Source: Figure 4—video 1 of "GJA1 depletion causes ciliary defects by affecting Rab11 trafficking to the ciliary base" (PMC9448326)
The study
The authors ask whether GJA1 has a role in making cilia, using Xenopus laevis embryos and human RPE1 cells. In Xenopus, motile cilia of the gastrocoel roof plate are needed to set up left-right asymmetry, so the authors also examined the heart at later embryonic stages, in ventral view, as a readout of left-right placement.

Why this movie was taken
It is the wildtype control, showing the heartbeat of a living, untreated embryo; a companion movie shows an embryo injected with a GJA1 morpholino. It is a single colour panel with no fluorescent marker described, probably taken on a stereo microscope. The view is presumably ventral, but neither the caption nor the frames state the orientation. Exact stage, frame interval, playback speed and scale are not given, and no clock or scale bar is visible in the frames supplied. Many frames in the file are repeats (about 104 of 297 are distinct).

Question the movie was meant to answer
How does the heart of a wildtype embryo beat, and how are its parts placed relative to the left and right of the body?

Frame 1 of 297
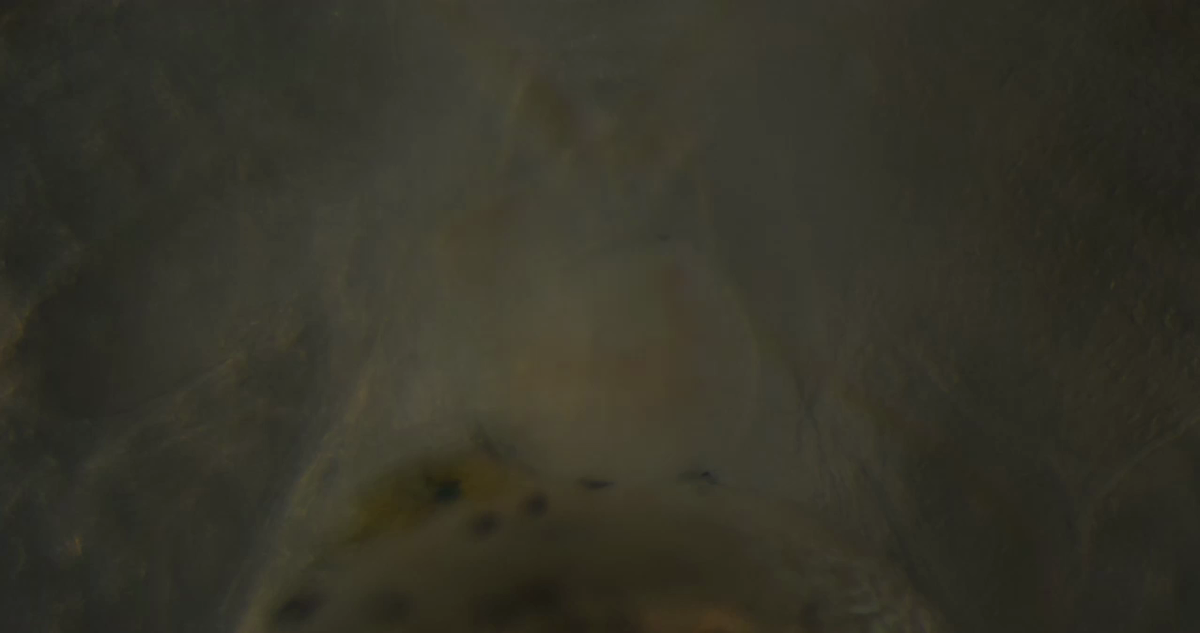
The heart of a living, untreated Xenopus tadpole lies here in its pericardial cavity, probably between the branchial baskets and just in front of the liver and gut, whose covering carries scattered melanophores. In Xenopus generally, blood passes from the sinus venosus through the atria into a single ventricle and out along the outflow tract. Pacemaker depolarisation spreads between cardiomyocytes through gap junctions, so each chamber contracts in turn.

The heart also records an earlier decision: cilia in the gastrocoel roof plate drive leftward flow, which relieves Nodal inhibition on the left and allows Nodal–Pitx2 signalling to direct asymmetric looping. This control therefore shows the normal arrangement against which GJA1 knockdown can be judged, though GJA1 could in principle also affect the heart directly.

At this moment, faint haemoglobin-tinted areas within the translucent heart region, including an elongated streak on one flank, suggest blood in a chamber or vessel, but the chamber borders are too blurred to name. One frame cannot distinguish filling from contraction. A bile-tinted patch on one side of the abdomen is probably gallbladder; if the view is ventral with the head away from the gut, it lies on the embryo's right, its usual side.

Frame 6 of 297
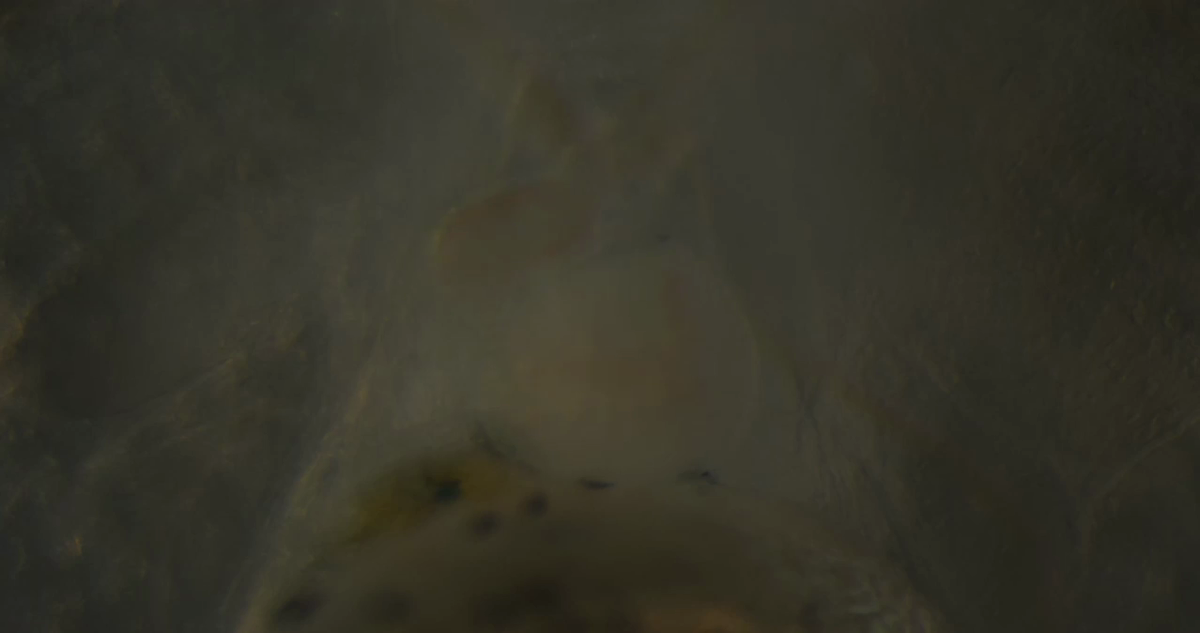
The heart is beating, and blood has entered a chamber at its head-facing end. This sac, barely discernible at first, abruptly becomes rounded and haemoglobin-tinted at its lateral end, then lengthens toward the midline into an oval whose margins hold more tint than its centre. The lateral end is already paling slightly as the midline end gains tint, so blood seems to move through the sac toward the midline.

Its position in front of the main heart mass suggests the outflow tract receiving ventricular ejection. Behind it, the flank streak fades, most clearly at its head-facing tip, and the heart mass's head-facing border draws back by about 2% of its length. A contracting ventricle would do this, although the swelling sac could also push that border. An atrium filling from the veins is not excluded; the order of later contractions should help decide.

The sac lies on the gallbladder's side, the embryo's right if the view is ventral. Xenopus hearts are scored as normally looped when the outflow tract is directed to the right (PMC6288790), so this placement probably reflects normal situs.

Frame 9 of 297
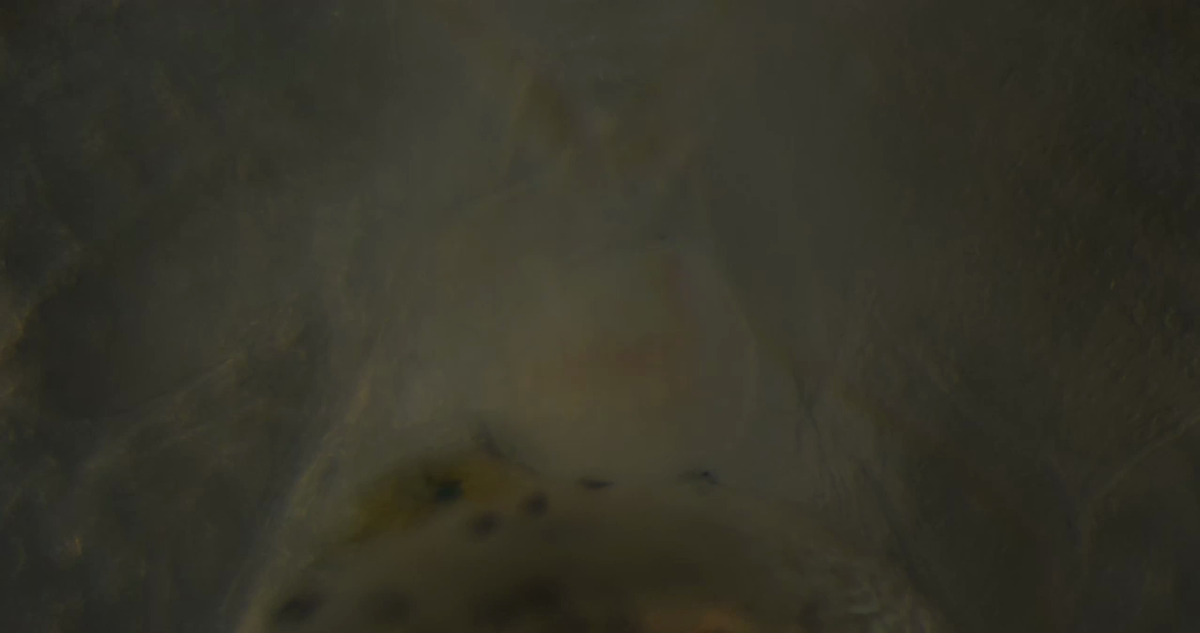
The sac at the heart's head-facing end has emptied: its rounded lateral end and tinted margins have faded almost into the surrounding tissue, so the distension was a transient pulse of blood. Meanwhile the haemoglobin tint in the main heart mass has become stronger and more compact, forming a transverse band that meets the streak on the flank opposite the gallbladder. The heart mass's head-facing border also extends headward by about 3% of its length, as a relaxing, refilling ventricle would. The two compartments are therefore out of phase, as expected of chambers working in series.

If the sac is the outflow tract, its wall has probably recoiled or contracted and sent blood toward the arch arteries while the ventricle refills from the atria. An emptying atrium filling the ventricle would give the same reciprocal change, so this interval does not settle the sac's identity; no stream between the compartments or into the arches is visible. Sinking of the sac out of focus could add to its fading.

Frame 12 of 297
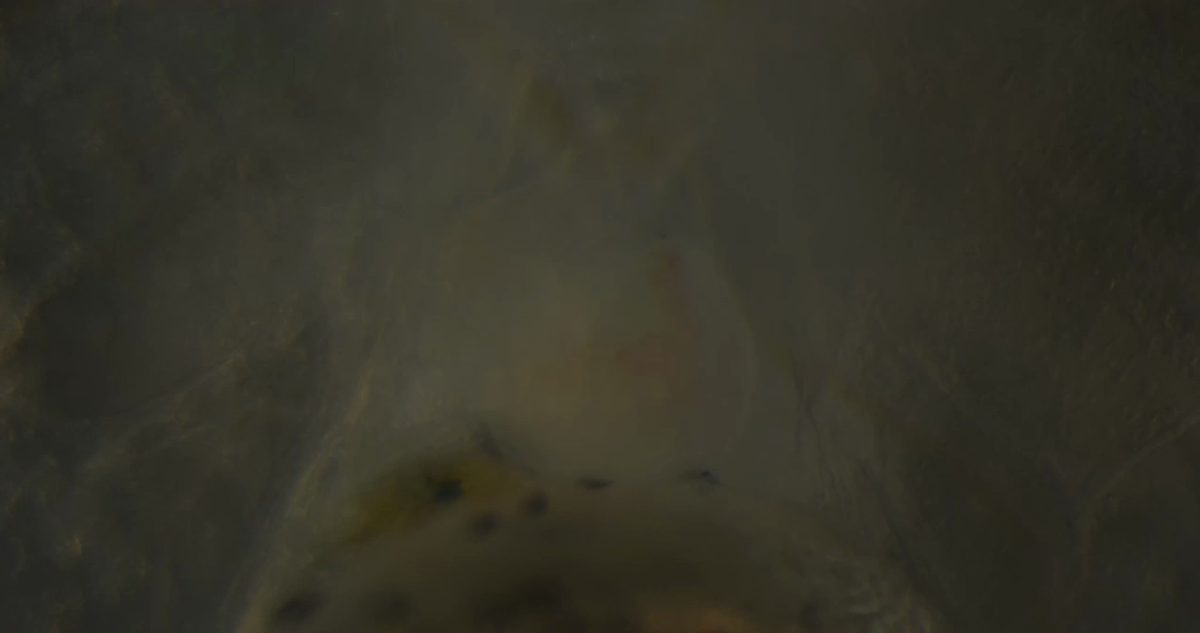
The heart is probably still in the filling phase that follows the sac's emptying: the sac at its head-facing end stays faint, with no new pulse entering it, while blood behind it redistributes gradually. The streak on the flank opposite the gallbladder becomes more distinct, especially at its head-facing tip, and now runs more continuously into the transverse band. The band keeps its tint and shifts slightly toward the streak.

A relaxed chamber receiving blood along that flank, perhaps from an atrium or a vein, would give this pattern. The ventricle's own curved lumen, tilting as its wall relaxes, could look the same, and a slight change in depth could also sharpen the streak. No blood cells can be followed, so the direction of flow along it is unknown.

The heart mass's head-facing border stays extended, or creeps slightly further headward, while the thin rim on the streak's flank draws in by less than 1% of the heart's width. Neither looks like ejection, so a relaxed, filling ventricle remains the best reading. The sac's identity remains open until the next beat.

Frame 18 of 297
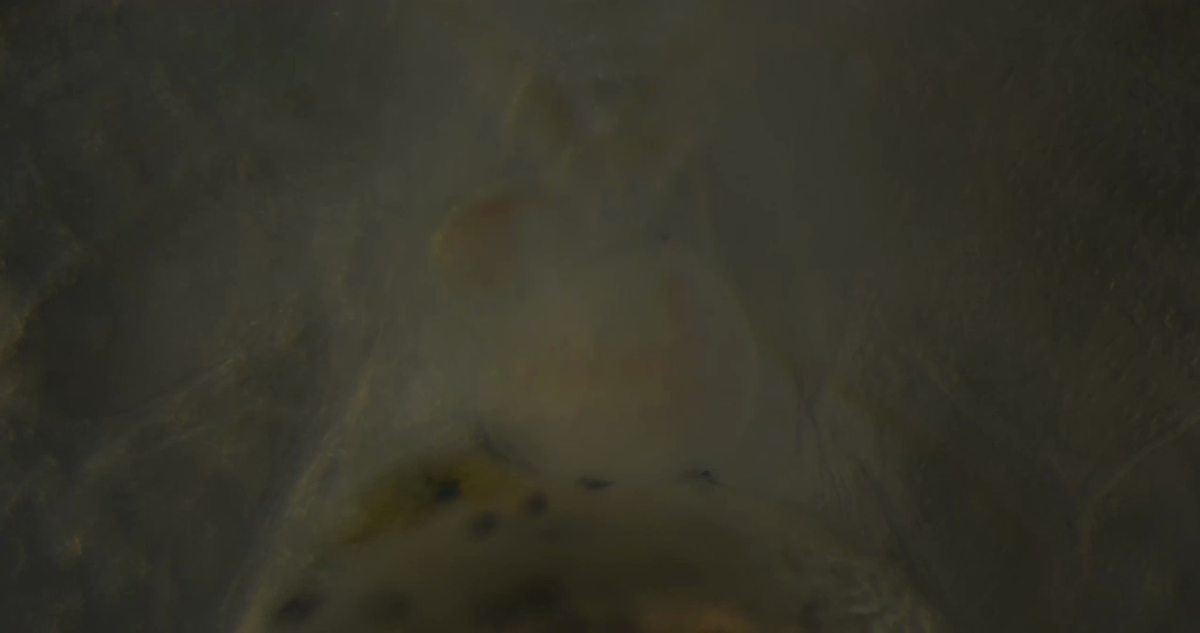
The heart has begun its next beat: the sac at its head-facing end refills with blood, first as a faint tint along its head-facing margin and then, abruptly, as a rounded, haemoglobin-tinted bulge with its lateral wall pushed out. The pulse returns to the same place with the same form, so the sac is a regular compartment of the cycle. This filling starts 15 file frames after the last, but playback timing is unknown, so no heart rate follows.

Just before the bulge, the flank streak starts to fade and the transverse band spreads toward the gallbladder's side; both then become more diffuse. As the bulge appears, the heart mass's head-facing border draws back by about 3% of its length, so the mass shortens as the sac fills. Blood passing along a looped, contracting ventricle into an outflow tract on the gallbladder's side would give this order, which modestly favours that identity. The sac could instead be pushing the border back, and no stream into it is visible. An atrium filling from the veins while the ventricle contracts therefore remains possible.

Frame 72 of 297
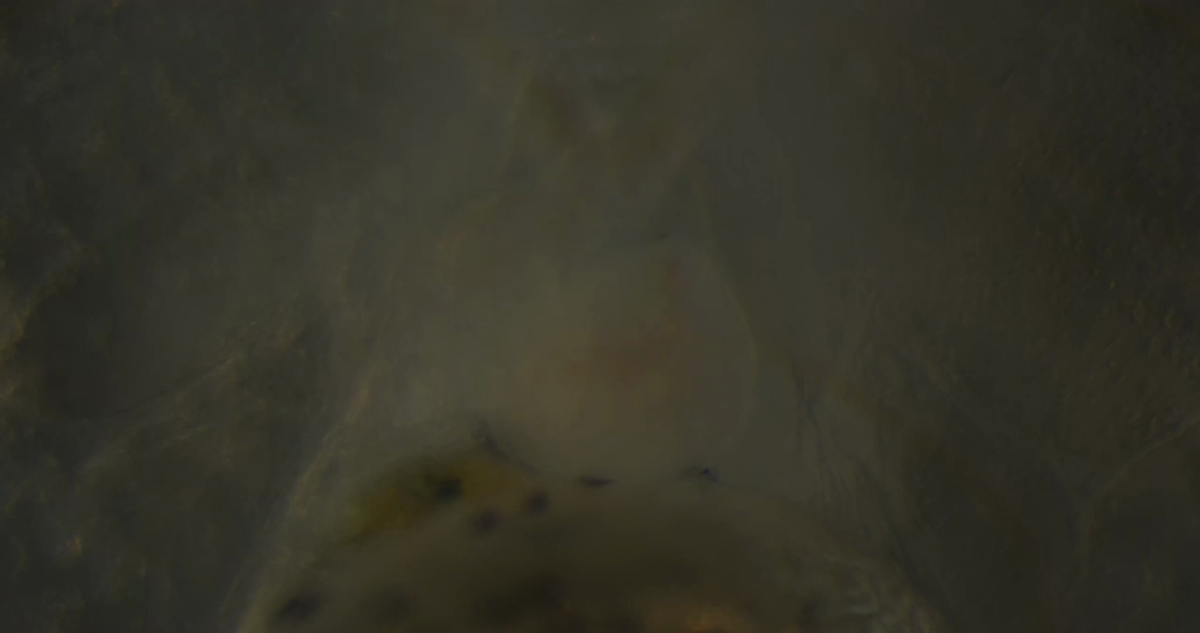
The heart has kept the same order and layout over several beats, as expected of an unperturbed pacemaker driving well-coupled muscle, though the movie does not measure conduction. Successive sac fillings are 15 to 18 file frames apart, which is the sampling step. Each cycle seen here repeats one order: the head-facing sac bulges at its lateral end, lengthens toward the midline into an oval, then empties, while tint in the main heart mass becomes stronger and more compact. It is now in that emptied phase: the transverse band is strong again and the heart mass's head-facing border has extended headward, while the flank streak's tip is only starting to return.

The sac stays distended for only about two-fifths of the cycle, which fits an outflow tract stretched by ventricular ejection, but a briefly filled atrium remains possible. The heart mass never loses its tint fully, so either the ventricle retains blood or the atria lie behind it.

With repeated frames, only about five distinct images cover each beat, so the "abrupt" filling noted earlier may partly reflect sparse sampling. The sac remains on the gallbladder's side, consistent with normal situs if the view is ventral.

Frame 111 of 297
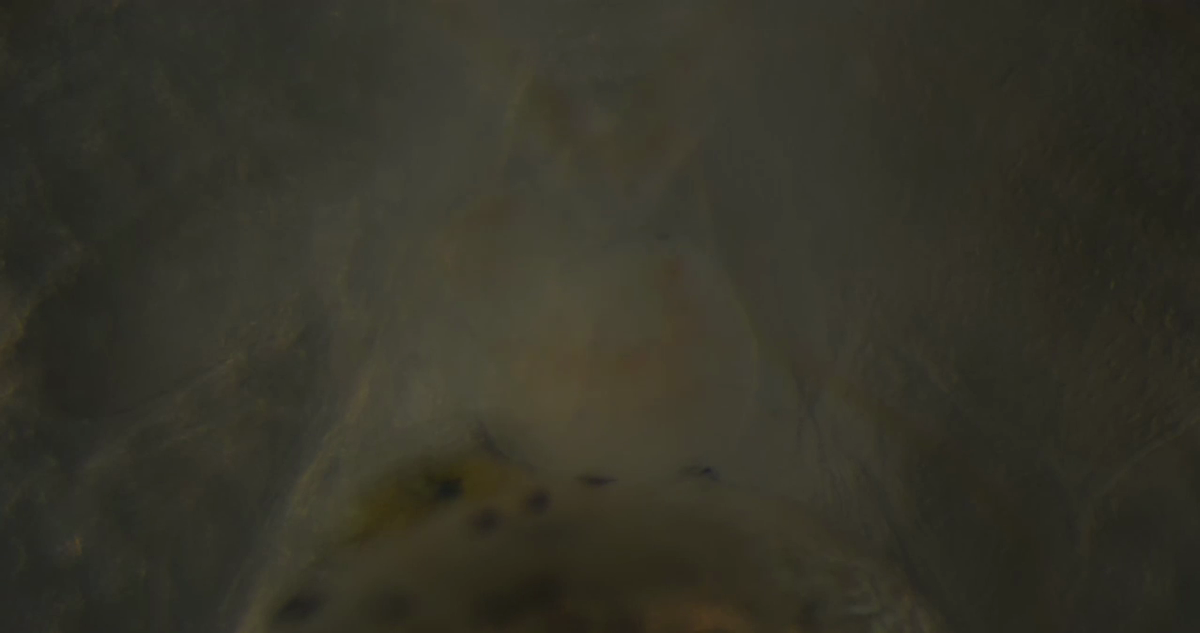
The heart has completed two more beats in the same order and is just starting another. Blood is only beginning to tint the sac's head-facing margin and lateral edge, while the transverse band is spread toward the gallbladder's side and less compact than just after the sac emptied. This repeats the early order seen before, so the coupling between the two compartments is stable, with beats of similar length within the coarse sampling.

These beats add a clue to the sac's identity. When it is caught half-filled, its lateral end is tinted first; when it is caught half-drained, its lateral end has paled while its midline end still holds blood. Filling and emptying thus both pass from the lateral end toward the midline. An outflow tract that receives ventricular blood laterally and sends it on toward the midline arch arteries would work in this way. Xenopus outflow tract has a myocardial wall (PMC13260624), so a contraction wave is possible, but elastic recoil or tilting through focus could look similar. The second beat drains between one distinct image and the next, so the speed of emptying is not resolved.

The sac has not shifted relative to the gallbladder, so the inferred normal situs is unchanged.

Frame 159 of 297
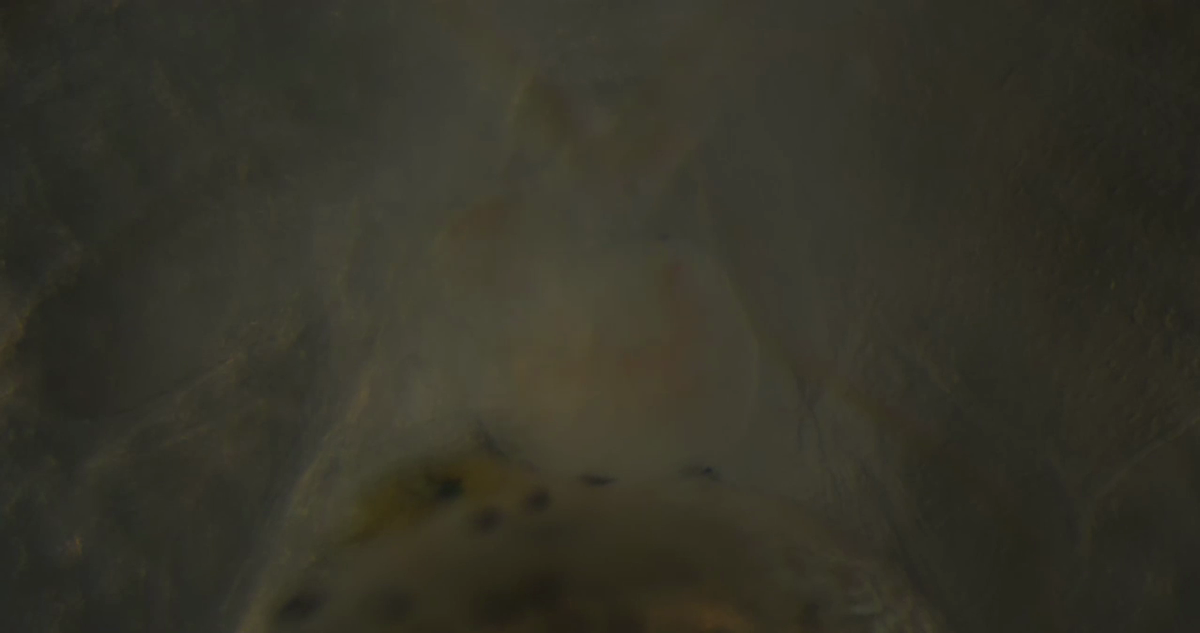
The heart is still beating steadily, with the same order of chamber filling over three more beats and about the same beat length (fillings start 15 or 18 file frames apart, averaging about 16), as expected if the pacemaker and conduction are stable. It is now at the start of another beat: blood tints the sac's head-facing margin, a little more than at the same stage before, while the transverse band has become diffuse.

The preceding beat shows that the phases overlap. The sac loses tint while still holding its oval outline, and the band is already becoming compact. The lateral end pales first, with the midline end still holding most of its tint, as in earlier beats. The band is strongest once the sac has vanished. A ventricle refilling from atria behind it while the outflow tract drains forward would give this overlap. An atrium emptying into the ventricle would overlap in the same way, though it would less readily explain the lateral-to-midline order.

The sac stays on the gallbladder's side and the flank streak opposite, so the looped layout is unchanged.

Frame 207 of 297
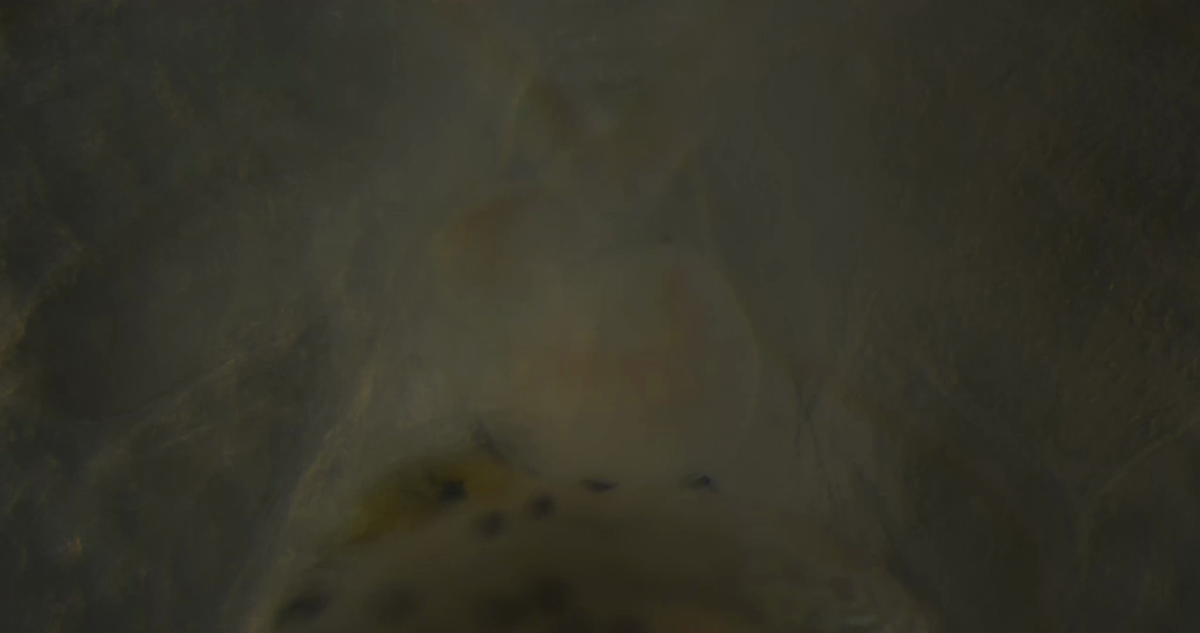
The heart keeps its rhythm and layout over three more beats, with no missed or extra beat, as expected if pacemaker firing and conduction stay regular. The latest fillings are 15 file frames apart. The heart is now early in another beat, with blood rounding the sac's lateral end more fully than in the last note, which reflects a later phase rather than a stronger beat.

In the latest cycle, the transverse band regains tint as the sac fades, and the flank streak's head-facing tip becomes most distinct slightly later; both weaken as the sac refills. This order makes the streak less likely to be a vessel feeding the band, which would probably darken first, and fits two parts of one ventricular lumen that fill and then eject together. The lag is subtle, and wall movement through the focal plane could mimic it.

The sac therefore looks somewhat more like an outflow tract, though an atrium is not excluded. It remains on the gallbladder's side, so the inferred normal situs stands. Separately, the front of the gut has begun sliding slowly away from the head, most on the side opposite the gallbladder, with the heart mass following by a smaller amount. Gut or body-wall relaxation is possible, as is a tilt of the embryo.

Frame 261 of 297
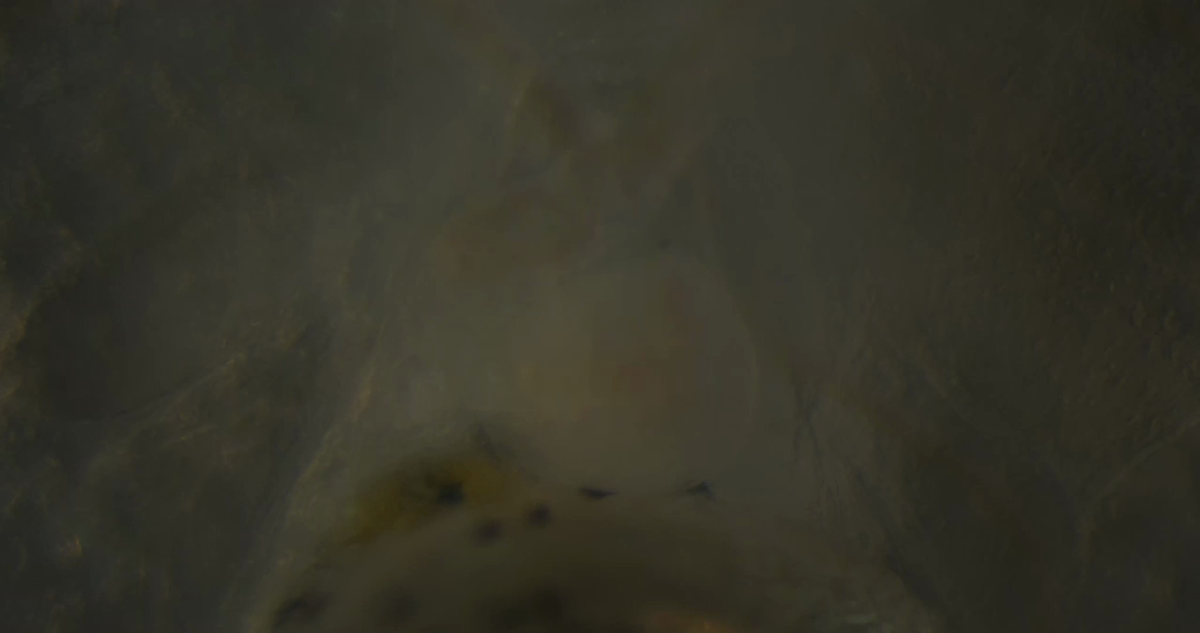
The heart is still beating steadily, with the same beat length (the sac's oval stage returns after about 15 file frames) and the same layout, so pacemaker firing and conduction probably remain stable. It is now late in the sac's emptying: the oval has faded but its outline persists, while blood tint is regathering in the centre of the main heart mass. This again shows the overlap between one compartment draining and the other refilling.

The latest beats repeat the lateral-to-midline order: as the sac drains, its lateral end loses tint while its midline end holds nearly as much as before. This makes an atrium somewhat less likely. No beat-by-beat pulse of tint can be followed further forward into the midline tissue ahead of the sac, so flow into the arch arteries is not shown.

The slow slide of the gut's front edge away from the head has levelled off, after the heart mass moved the same way by roughly half as much. The gallbladder and branchial region moved less still. The heartbeat continued through it. The sac stays on the gallbladder's side and the flank streak opposite, so the inferred normal situs still depends on the view being ventral.

